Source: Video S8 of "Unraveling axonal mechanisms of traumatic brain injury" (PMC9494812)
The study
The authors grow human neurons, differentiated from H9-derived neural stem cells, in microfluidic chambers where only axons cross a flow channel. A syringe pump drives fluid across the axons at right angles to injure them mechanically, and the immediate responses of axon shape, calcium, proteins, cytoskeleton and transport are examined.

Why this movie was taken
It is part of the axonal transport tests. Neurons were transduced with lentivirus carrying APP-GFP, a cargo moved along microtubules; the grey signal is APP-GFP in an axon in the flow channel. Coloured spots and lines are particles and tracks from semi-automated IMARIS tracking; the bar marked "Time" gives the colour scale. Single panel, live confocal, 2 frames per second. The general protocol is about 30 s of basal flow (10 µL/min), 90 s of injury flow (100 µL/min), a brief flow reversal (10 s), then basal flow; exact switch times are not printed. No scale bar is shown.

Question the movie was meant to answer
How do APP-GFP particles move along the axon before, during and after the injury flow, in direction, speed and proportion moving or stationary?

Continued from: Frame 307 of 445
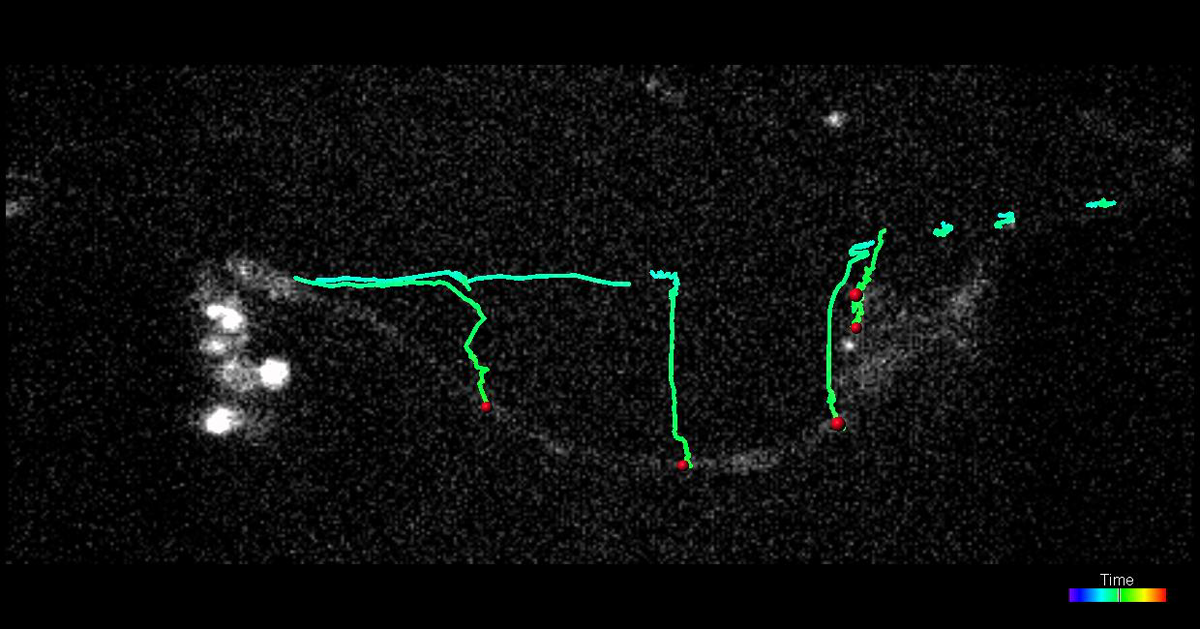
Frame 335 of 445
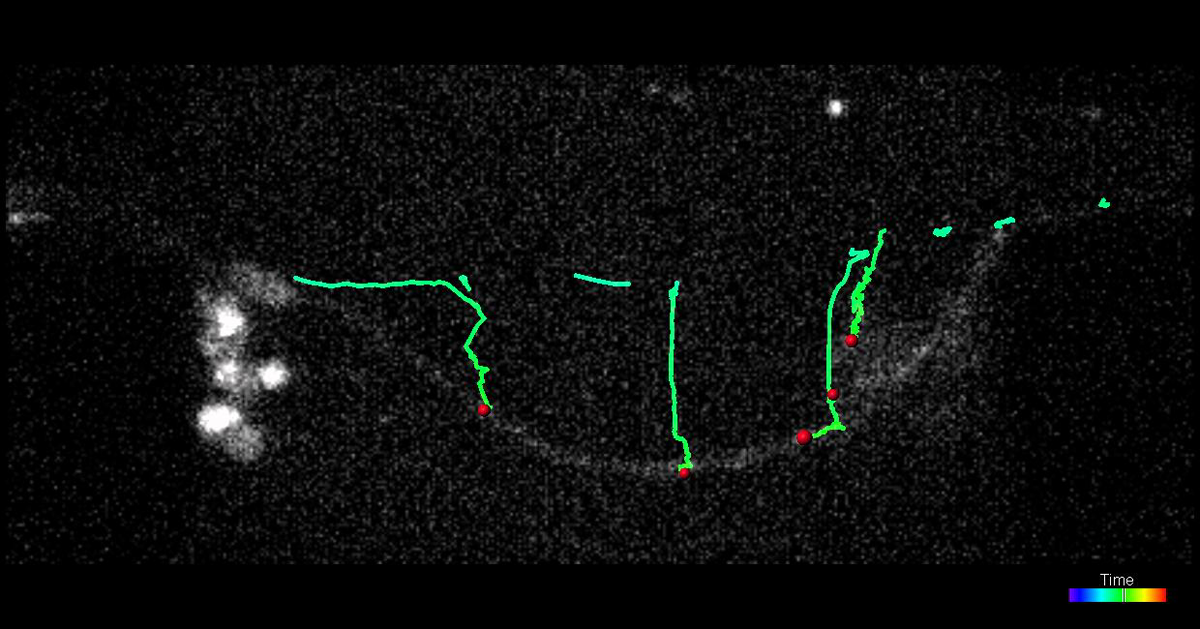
The axon has reached near-balance under its load and can still move cargo along its bent shaft. The leading vesicle holds still until about 158 s, then travels down the right limb in its original leftward direction until 167 s, closing roughly a fifth of its distance to the mid-shaft vesicle. That vesicle and the former rightward runner barely shift, so passive sliding of the shaft is unlikely. A motor has probably re-engaged, although the pace is well below the fast baseline runs. This stretch therefore retains usable microtubules and ATP, with paused cargo elsewhere.

The right limb sharpens into a continuous band from near the bow to the original axon line, so breakage there is now very unlikely. Haze and bright bodies remain beside this band; they are probably the material that swept in at about 134 s, lying against the axon rather than part of it. A newly tracked punctum behind the leading vesicle may be further cargo or part of that material.

A faint shaft also reappears left of the snagged material, suggesting continuity there. That material changes little apart from one hazy body brightening, which cannot separate debris from swelling.

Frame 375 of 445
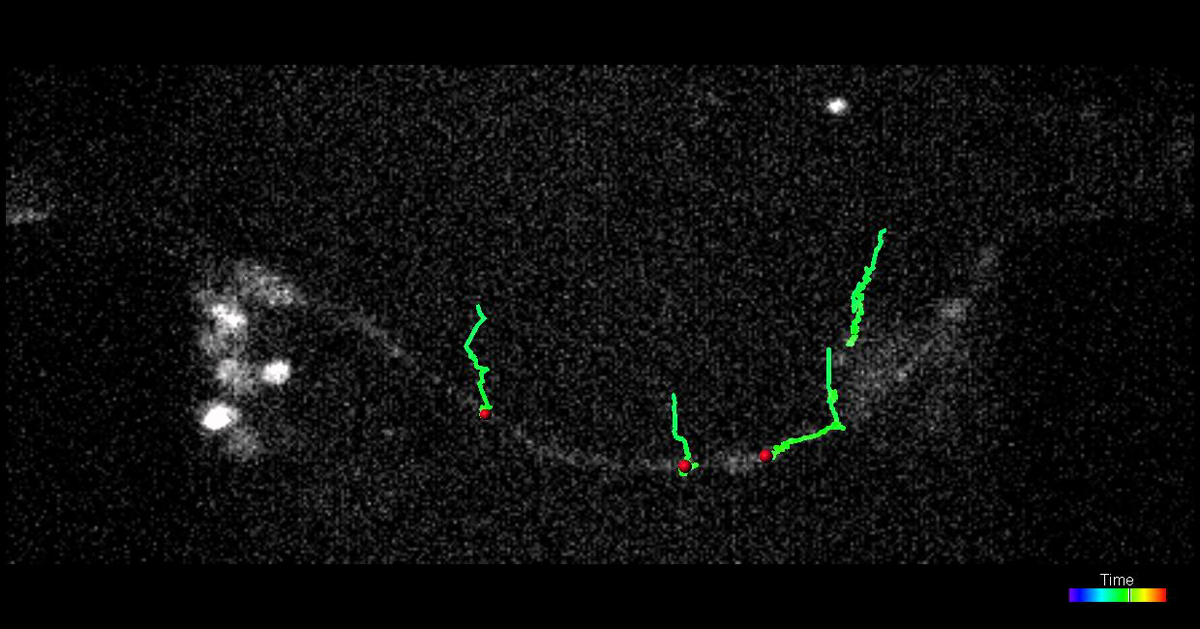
The axon holds its bowed shape, its deepest part barely shifting, almost a minute after the sharp bowing began. Tension and load therefore remain nearly balanced, whether the load is continuing flow or drag on the material caught on the axon. The mid-shaft vesicle and the former rightward runner only jitter, showing that the loop is nearly stationary.

Against that fixed shaft, the leading vesicle still advances leftward, closing about a third of its remaining distance to the mid-shaft vesicle. Most of this comes in the first 6 to 7 s; it then largely stalls and inches on near the end. Its motors probably still engage intermittently, but it moves more slowly than in the previous interval. One vesicle cannot show whether bending, obstacles or ordinary pausing slows it.

From about 181 s, the left limb becomes traceable from the snagged material almost to the runner. Its earlier disappearance was therefore probably defocus, and breakage there is unlikely. The snagged bodies flicker without steady growth, which argues against progressive swelling. The puncta beside the right limb drop out of tracking as that region blurs, which does not show that they moved.

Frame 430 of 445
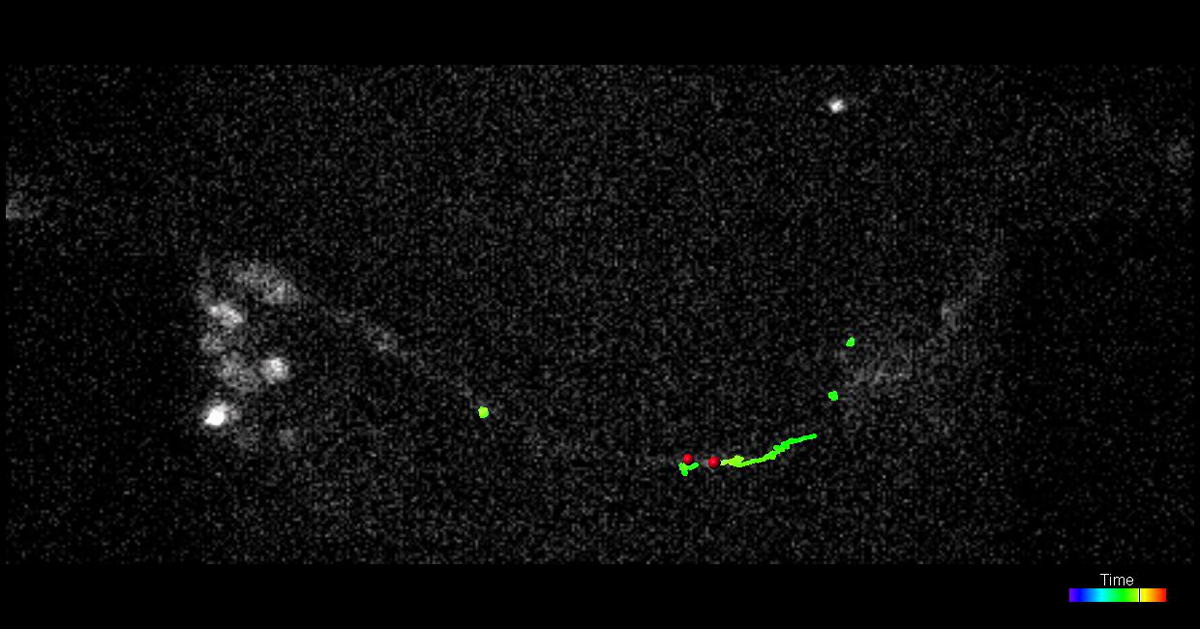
The axon begins a slow, partial recoil while motors still carry cargo through the deepest part of its bow. The loop's bottom creeps steadily back toward the original axon line, by about 4% of its depth over this interval, carrying the mid-shaft vesicle with it. The right limb and the snagged cluster hardly move. Falling drag with tension retracting the shaft is likely, but printed flow times would be needed to tell this from slow tightening under unchanged flow.

The leading vesicle covers about two thirds of its remaining distance to the mid-shaft vesicle in three phases: it advances until about 199 s, slips slightly back and dithers for several seconds, then moves leftward again from about 204 s. Because the mid-shaft vesicle hardly moves along the axon, this is probably motors detaching, pulling against each other and re-engaging, rather than shaft sliding. The average pace is about that of the previous interval, so transport is slow and interrupted, but there is no progressive arrest here.

The former rightward runner stays still, with detections becoming patchy until about 214 s. The shaft also dims, so loss of detectable signal is likelier than departure. The snagged bodies do not grow, which still gives no support for progressive swelling.

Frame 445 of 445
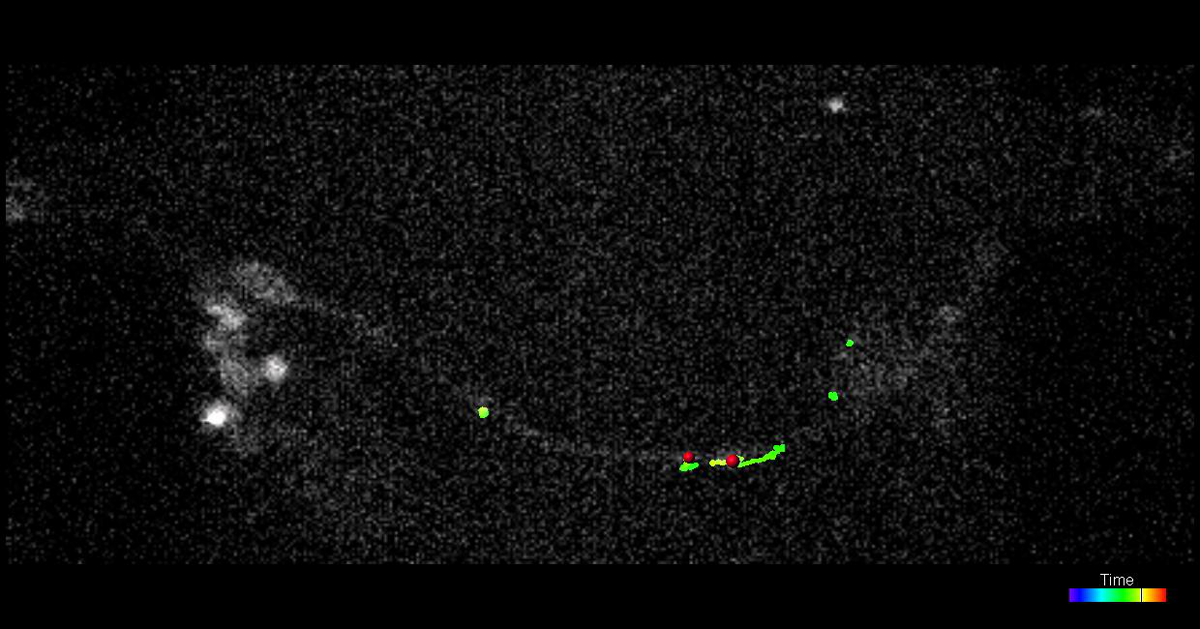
The axon remains deeply bowed at the end of the recording, and motors probably now reverse its leading vesicle. That vesicle stays paused close to the mid-shaft vesicle until about 219 s, then runs steadily back rightward, giving up over a third of the ground it gained in the previous interval at about three times its recent average pace. The mid-shaft vesicle beside it hardly moves, so shaft sliding cannot explain this. An opposing motor has probably taken over, although a brief backward slip or a tracking switch to a neighbouring punctum remains possible.

The former rightward runner is redetected once, at about 221.5 s, in its old place, confirming that the cargo had stayed put. The shaft can be followed from the left limb through the deepest part of the bow, without breakage or clear swelling there. The slow recoil continues only slightly, leaving over nine tenths of the bow's depth. Drag may persist, the material caught on both limbs may hold the loop out, or the axon may have gained slack it cannot quickly take back. This axon was thus bent without a complete transport block, but too few vesicles were tracked to measure partial impairment.

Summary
Kinesin and dynein carry APP-GFP vesicles along the axon's microtubules, while membrane and cytoskeleton bear the fluid drag. During the first 28 s, vesicles moved both ways with pauses. From 28 to 84 s transport became more stop-and-go, but a nearly stalled vesicle ran again from about 70 s. From about 75 s the axon's middle sagged slowly, while a vesicle still ran through the left half to near mid-shaft between about 108 and 120 s. The axon then bowed sharply from 130 to about 140 s, carrying its vesicles sideways. Hazy material swept onto its right limb near 134 s and more lodged on its left bend near 140 s. Bowing slowed as tension approached balance with drag, then the loop rounded into a U by about 153 s.

On the bent shaft, most tracked cargo paused, but the leading vesicle moved slowly and intermittently from 158 to about 214 s while its neighbour stayed nearly still. It probably reversed from about 219 s. The loop recoiled slowly, by about 6% of its depth, without visible breakage or convincing swelling.

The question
Partly answered. Before sharp bowing (frames 1–260), vesicles moved both ways, mixing fast runs, pauses and small reversals; the fastest run came during the mild sag, at about 114–119 s. During sharp bowing (261–290), most displacement was passive, although a rightward vesicle reached the slanting shaft before stopping or merging with a paused one. On the bent axon (307–445), at least one vesicle kept moving, mostly leftward and slowly, then probably rightward and faster, while the others held still. Bending therefore did not abolish transport.

A reliable moving fraction or mean speed cannot be given: few vesicles were tracked, detections dropped out and no scale is shown. The soma side is unknown, so anterograde and retrograde are unassigned. Drag was already acting within the nominal injury window, but it outlasted it. In the study's synaptophysin movie, an axon likewise sagged from roughly 65–70 s, was deepest near 165 s and had returned about halfway by roughly 255 s, so effective flow probably lags the nominal times. Without printed switch times, "after" cannot be cleanly separated here. The time bar ends about three-quarters along, so later recovery may be missing.

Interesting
1. Cargo crosses the deepest part of the bow (frames 335–445). Microtubules there may bend or slide without losing all usable tracks. I am fairly confident of motor-driven movement, less so of intact microtubules. Imaging labelled tubulin or EB comets with APP, followed by electron microscopy, would test this.

2. Neighbouring vesicles behave differently: one moves or reverses while another sits still, and a fast runner passes a stationary punctum (frames 217–240, 445). Motor control on each cargo may matter more than a global energy failure. Confidence is moderate because identities can swap. Two-colour or photoactivated cargo, faster imaging and motor-specific inhibition would help.

3. The axon sags for about 50 s, then yields abruptly and keeps over nine tenths of its depth. Sudden loss of an adhesion, slack drawn in from the right or stretching could explain the jump: material and a round body on the right shifted inward together as it happened. The companion axon recovered more, so debris caught on both limbs may hold this one out. Bowing is certain; its cause is not. Logged flow, fiducial marks along the shaft, adhesion labels and controlled flow cessation would separate these possibilities.

